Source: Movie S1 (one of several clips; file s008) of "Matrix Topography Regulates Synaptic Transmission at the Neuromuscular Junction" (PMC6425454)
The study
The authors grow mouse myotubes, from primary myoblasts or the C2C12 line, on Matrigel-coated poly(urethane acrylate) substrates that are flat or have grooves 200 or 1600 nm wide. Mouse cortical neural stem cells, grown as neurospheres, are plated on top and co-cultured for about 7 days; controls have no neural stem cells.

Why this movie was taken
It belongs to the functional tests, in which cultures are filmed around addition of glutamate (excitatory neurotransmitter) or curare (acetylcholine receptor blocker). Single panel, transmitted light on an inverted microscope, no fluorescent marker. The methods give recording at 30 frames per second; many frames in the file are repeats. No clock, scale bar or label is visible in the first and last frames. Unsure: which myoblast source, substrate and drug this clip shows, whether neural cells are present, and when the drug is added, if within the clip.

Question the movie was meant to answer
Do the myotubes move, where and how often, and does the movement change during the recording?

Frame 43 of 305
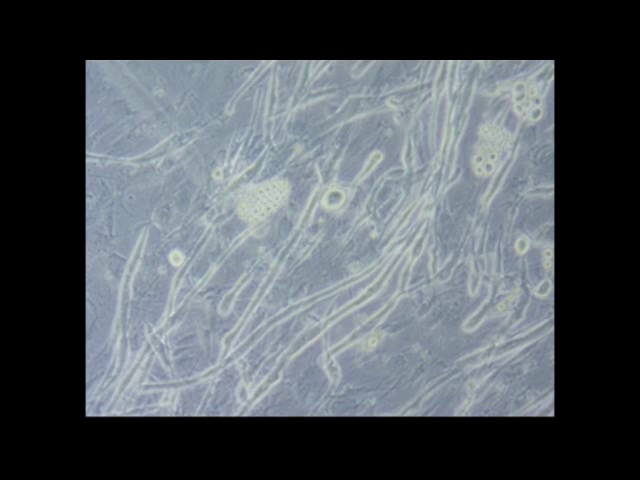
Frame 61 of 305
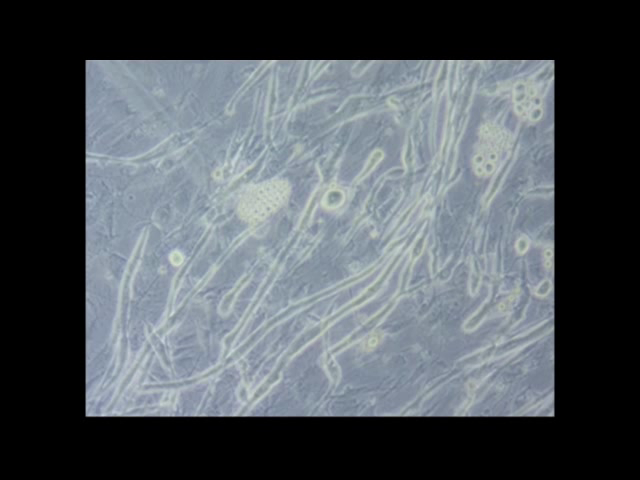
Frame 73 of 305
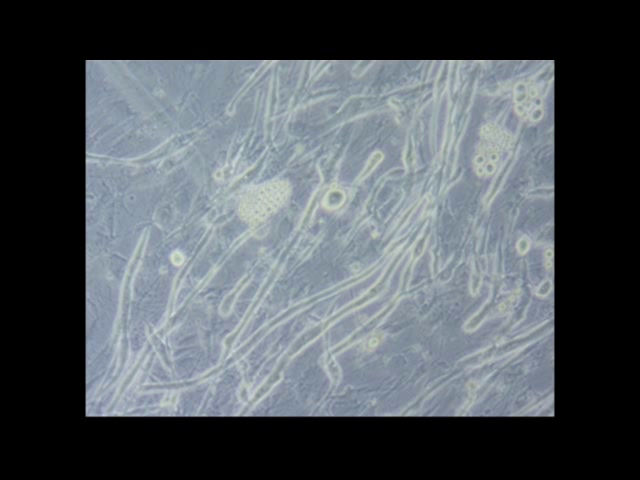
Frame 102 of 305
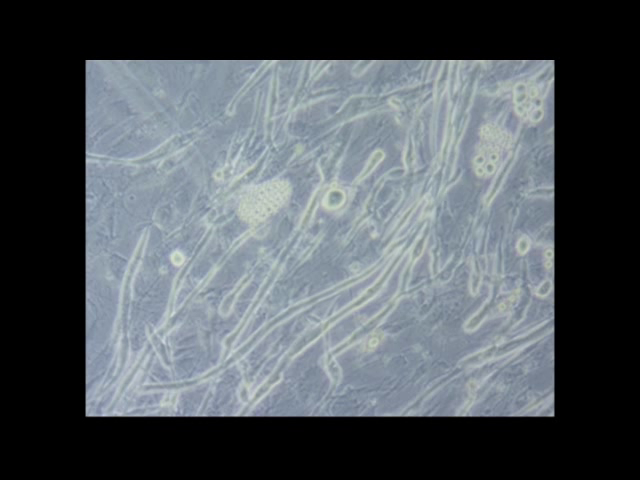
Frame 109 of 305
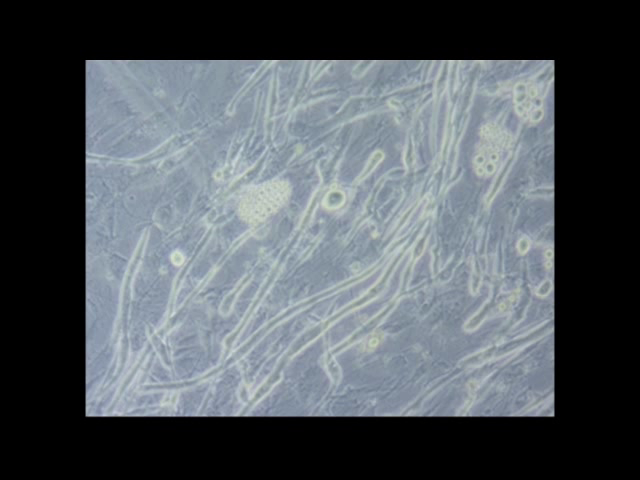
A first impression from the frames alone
One myotube behaves like a steady clock of about 1.8 beats per second, while the rest of the field changes. The noted shortenings fall at about frames 25, 43, 55, 78, 90, 108, 119, 143, 155, 173, 191, 209, 221, 239, 257, 275 and 293. From 43 to 143 there are six intervals in 100 frames, and from 143 to 293 nine intervals in 150 frames, so the mean is 16.7 frames in both parts, or about 0.56 s if playback is 30 frames per second. The 12- and 18-frame steps that looked irregular are roughly what a regular rhythm gives when the picture is renewed only every six frames or so, although the early steps scatter somewhat more. The mean rate holds through the fan's train, pause and restart and through both whole-field shifts. Inference: this tube has its own pacemaker, or one regular nerve input. It is the most useful internal control in the clip, because a drug reaching the whole dish would be expected to disturb it. Aliasing from faster beating is not excluded.

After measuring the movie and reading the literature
A muscle tube's beat turns regular halfway through
In one clip, one group of linked muscle tubes beats unevenly for about the first five seconds and then evenly for the next five (10 of 10 beats fit one rhythm), and in a second clip of the same cells, probably the curare test, it stops together with its neighbours.

What cannot be tested comes first: no fluid-only addition in this field, no faster recording and no calcium signal exist, so the cause of the rhythm is open.

The tube beside the round cell does beat, and the reader's frames are right. The clip holds 52 true camera pictures, about six file frames apart, plus codec refreshes without motion. With whole-field shifts removed, the branched end moves about 1.4-2 pixels and peaks at the listed frames.

The clock claim is firm only for the second half. From frame 149 one period of 17.0 frames explains about 90% of the motion (shuffled 95% level 50%), all 10 of 10 beats fit, and the first part predicts the rest at r=0.95. Earlier, steps of 12, 23, 12, 18, 11 and 24 frames fit a fixed clock for at most 5 of 7 beats, and the late clock run backwards gives r=0.05 to 0.51 depending on timing and fit. Evidence the other way: one period matches 15 of 17 beats overall, and frames 37-114 alone fit moderately (R2 0.78), though not beyond shuffled data. The change is therefore one of degree, clearest around 96-149.

The tube is not alone. The round cell, strands above it and the tube's far end share its beat, while the neighbouring fan shows no zero-lag correlation (-0.18 early, 0.03 late). The pacing element may lie elsewhere in this domain. At five pictures per second, 1.76 and 3.24 beats per second fit equally well late on.

By file order and length this is probably the C2C12, flat, glutamate clip of Figure 8D. File s011 shows the same field and is probably the curare clip of Figure 8E. There motion falls from 4.99 to 0.91, near background, after a whole-field jump at frame 48, and the fan stops too. If so, the tube is no drug-free control. But in a similar culture plain medium alone stopped all contraction at once, so the stop need not be curare. The near absence of contraction without neural cells favours nerve drive only in general.

The clock was found in 0 of 5 other movies, of which only s010 could be tested. The paper plots pooled percentages only. Beating near 1.2 Hz in nerve-muscle cultures, with arrhythmia in poorer ones, is known, as is nerve-free rhythmic activity at several hertz. What remains is a single case: one domain, in one clip, becoming more regular.

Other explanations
(a) Alias: true rate about 3.2 per s. 30-40%; fits as well, slightly better over the whole clip. Rate drift near the sampling limit could also make the early slow ramps (13-31, 61-78, 125-143). Not tested at a higher rate.
(b) Regular for the whole clip, with a few sampling or timing slips (the reader's view): about 20%. For: 15 of 17 beats, 37-114 R2 0.78-0.79. Against: back-prediction only r=0.05-0.51, windows at 96-149 fail.
(c) Mechanical or focus shifts at 73 and 114 cause the early unevenness: about 25% as a contributor. For: the worst windows straddle 114. Against: windows wholly before 73 also fit poorly (25-61, R2 0.44).
(d) Glutamate made it regular: about 8%; 1 clip, inferred drug, delay about 3 s, no fluid-only addition.
(e) Codec artefact as the source of beats: rejected.
(f) Passive pull by strands above the cell, with the pacing element elsewhere: about 20%; not separable by this tracking.
These are not mutually exclusive.

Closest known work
Nearest, opened: PMC7599749. Human myotubes with rat spinal cord explants, baseline about 1.2 Hz, raised by glutamate, stopped by bungarotoxin or tubocurarine, 24 fps video; arrhythmic contractions noted with poorer neural input. In that paper adding plain medium as well as toxin stopped contraction at once in controls, which directly weakens any drug reading of the stop in s011. Same: nerve-driven beating of similar rate and the same drugs. Differs: group means, no interval analysis of one tube in the passages read. Left as new: only the within-clip change of regularity in one domain.
PMC6190753, opened: nerve-free mouse myotubes spike at about 5 Hz, later in synchrony; cites muscle-intrinsic activity above 1 Hz. Electrical, long-term.
PMC5095645, opened: rat myotubes alone, synchronous bursts, possible electrical coupling.
PMC4672046, opened: stem-cell nerve-muscle cultures, spontaneous action potentials; no rhythm analysis in the passages read.
PMC7190368, PMC4605379: seen in search only.

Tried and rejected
Codec refresh as the source of beats. One constant clock for the whole clip, in file time and picture index: disfavoured, not excluded (15 of 17 beats matched). Target as an isolated tube. Target as a control untouched by drug (depends on s011 being the curare clip). Resolving the alias from the two uneven camera gaps: only a weak preference for 9.3 frames. Rhythm scan in s007, s009 and s020: too few moving pictures. Not run: lagged target-fan coupling, fluid-only control, faster filming.

